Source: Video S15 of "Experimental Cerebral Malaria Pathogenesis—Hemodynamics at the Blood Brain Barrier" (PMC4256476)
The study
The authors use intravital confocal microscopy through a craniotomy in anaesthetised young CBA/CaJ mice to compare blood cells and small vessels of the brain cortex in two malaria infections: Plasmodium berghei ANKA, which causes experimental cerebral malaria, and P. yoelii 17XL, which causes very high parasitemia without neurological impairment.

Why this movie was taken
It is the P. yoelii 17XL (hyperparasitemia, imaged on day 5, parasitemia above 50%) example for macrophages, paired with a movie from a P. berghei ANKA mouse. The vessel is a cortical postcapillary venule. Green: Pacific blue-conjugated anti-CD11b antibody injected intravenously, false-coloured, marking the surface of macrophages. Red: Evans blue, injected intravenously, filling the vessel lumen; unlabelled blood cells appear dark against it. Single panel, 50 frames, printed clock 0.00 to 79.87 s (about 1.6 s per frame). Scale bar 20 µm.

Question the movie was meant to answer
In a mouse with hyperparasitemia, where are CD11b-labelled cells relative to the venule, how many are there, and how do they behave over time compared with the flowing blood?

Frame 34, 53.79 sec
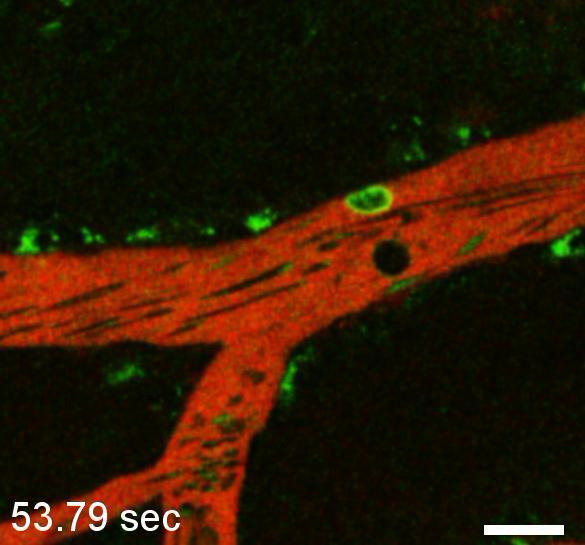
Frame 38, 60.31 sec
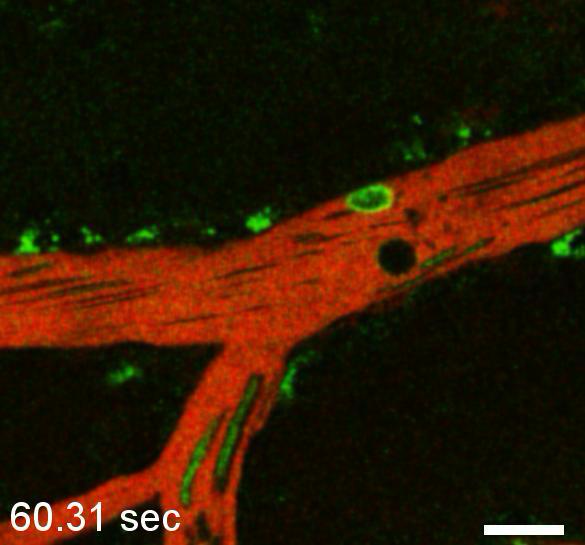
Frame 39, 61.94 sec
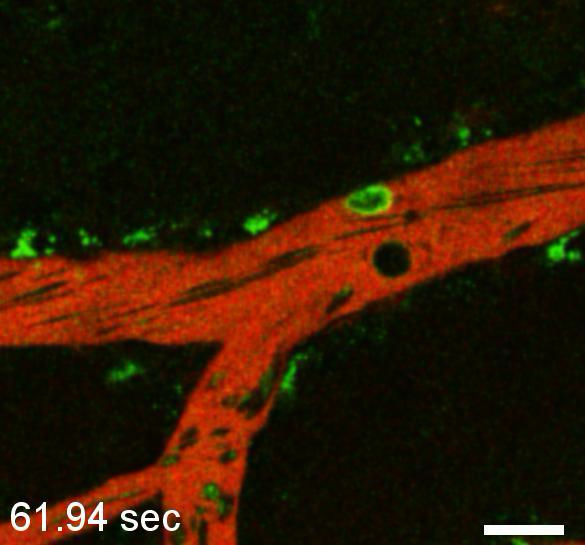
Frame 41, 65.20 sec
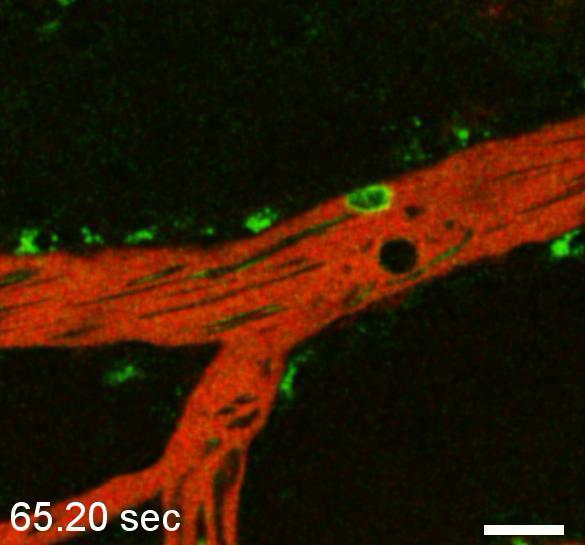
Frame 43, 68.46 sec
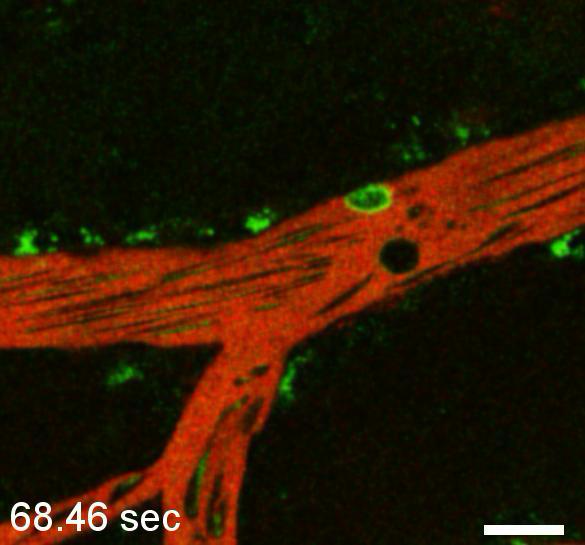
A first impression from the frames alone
Material builds up beside the two held cells: one small body, then several, then a persistent mottled patch. Seen: no distinct body lies there early. One 3-4 µm body is clear at frame 34, a second by frames 40-41, several small ones at 43, then a mottled low-contrast patch at 47-50, plus a separate body holding at the wall from 48 to 50. The first body shifts in the same direction as the creeping round cell. Some of the smallest bodies faded, so growth is not steady. Inference: early platelet capture, cell fragments, shed membrane or strands linking the cells could be trapped here. If blood flows this way, the patch lies in the round cell's wake. In the malaria setting, a micro-aggregate around arrested leukocytes without visible loss of flow would be notable, but none of these bodies was labelled as platelets.

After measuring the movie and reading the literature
Small unlabelled bodies held beside a creeping leukocyte
In one brain venule of a mouse with heavy but non-cerebral malaria, one or two small unlabelled bodies held still beside a slowly creeping white cell for about 20 seconds and were followed by a lacy stationary patch in the last three frames; what they are made of cannot be told from this movie.

The test that would decide what this material is cannot be run: the movie has no platelet label and no z-stack, and it ends three frames after the patch appears. What follows concerns one venule in one mouse.

Two cells are held in the venule: a CD11b-positive cell on the wall and a round CD11b-negative cell, about 11 µm wide, that creeps about 6 µm in 80 s. Small bodies beside the round cell are real. A dark-spot detector finds one to three of them in 15 of 15 frames from 33 to 47, in 2 of 32 frames before, and once in 150 control-area frames. The clearest body stays for 14 frames and carries no raised CD11b signal at its centre. It moves about 3 µm the same way as the round cell, the only body for which motion was measured.

The patch is real in 3 frames, 48-50. Its texture holds still better than in any of 8,508 comparison windows, though the margin over the best earlier one is small (0.65 against 0.62) and the window was chosen after seeing the patch. Frame 47 does not share it. The first body disappears in the same step, so growth from body to patch, the heart of the first reader's title, is not shown. A standing dim zone lies next door. Perivascular landmarks stay in register, which argues against a large focus change but not a small one.

Platelets lead, at about 0.4. CD41-labelled platelet clusters in Video S20 look alike in Evans blue, but texture scale did not discriminate, and 3-4 µm is large for a single platelet. Leukocyte tethers or fragments, and an unlabelled surface entering the focal plane, remain open. Two other PyXL time-lapse movies gave no match; the persistent body inspected in S11 is a GR-1-positive structure, and the test there was noisy.

The source paper does not report the sequence. Fig 2 shows this vessel early, with one small body but no cluster or patch. The paper, and the same laboratory's 2012 paper, say platelets do not arrest in PyXL, while in P. berghei ANKA they gather by arrested leukocytes. What is left as new is narrow: unlabelled bodies held beside a leukocyte in one PyXL venule.

To decide, label CD41 in PyXL mice, choose venules with an arrested leukocyte, and take repeated short z-stacks for minutes. Platelets predict CD41 in bodies and patch; tethers or focus predict none.

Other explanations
(a) Leukocyte processes, tethers or shed fragments (0.25). For: one body moves with the round cell, 1 of 1 measured; scattered dots and a faint chain at frames 33 and 38 by eye. Against: bodies lie 10 µm or more from its centre, and the patch spans about 15 µm. Untested: membrane label.
(b) Unlabelled cell or vessel surface entering the optical plane (0.25 for the patch, 0.05 for the bodies). For: patch appears in one frame step, is low in contrast, next to a standing dim zone. Against: static patterns and widths barely change. Untested: z-stack.
(c) Extracellular DNA or fibrin strands (0.07). Reticular look only; no label.
(d) Flowing cells or noise (below 0.03). Against: 1 spot in 150 control frames and 0 of 8,508 windows matching the patch.
(e) Remains of slow CD11b-positive cells passing along the lower wall at frames 46-47: plausible for the wall body; as a trigger for the patch, one coincidence in time only.

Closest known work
NEAREST: PMC3486917 (opened; same laboratory, 2012): platelets marginalise singly and in small clusters, in close association with arrested leukocytes, in PbA mice with cerebral malaria; in PyXL they travelled at blood velocity for at least an hour and failed to arrest. Left as new: only that unlabelled small bodies are held beside a leukocyte in one PyXL venule.
PMC4256476 (source, opened): same contrast between infections.
PMC4221155 (opened): reticular and spot-like extracellular traps anchored to leukocytes with platelet aggregates in septic mice. Same: stationary reticular material by adherent leukocytes. Differs: labelled, other organs, sepsis.
PMC8230032 (abstract only): neutrophil tethers about 20 µm long, relevant to rival (a).
PMC3118350 (abstract only): leukocyte and platelet accumulation in PbA brain vessels.

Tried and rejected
Mean Evans blue level: not diagnostic. Four-frame correlation scan: patch scored only 0.31 for 47-50 because frame 47 lacks it; highest windows lay near the first body and the edge of the CD11b cell. It was replaced by a three-frame scan over 48-50, chosen after seeing the patch, so the zero counts are descriptive, not a significance test. Texture length scale: failed to discriminate. Persistence test in S11 and S13: too many chance hits in S11 to be a clean negative. First round-cell tracking merged with the wall and was redone. Flow change not tested: only 3 patch frames. Flow direction not fixed, since the scan direction is unknown.

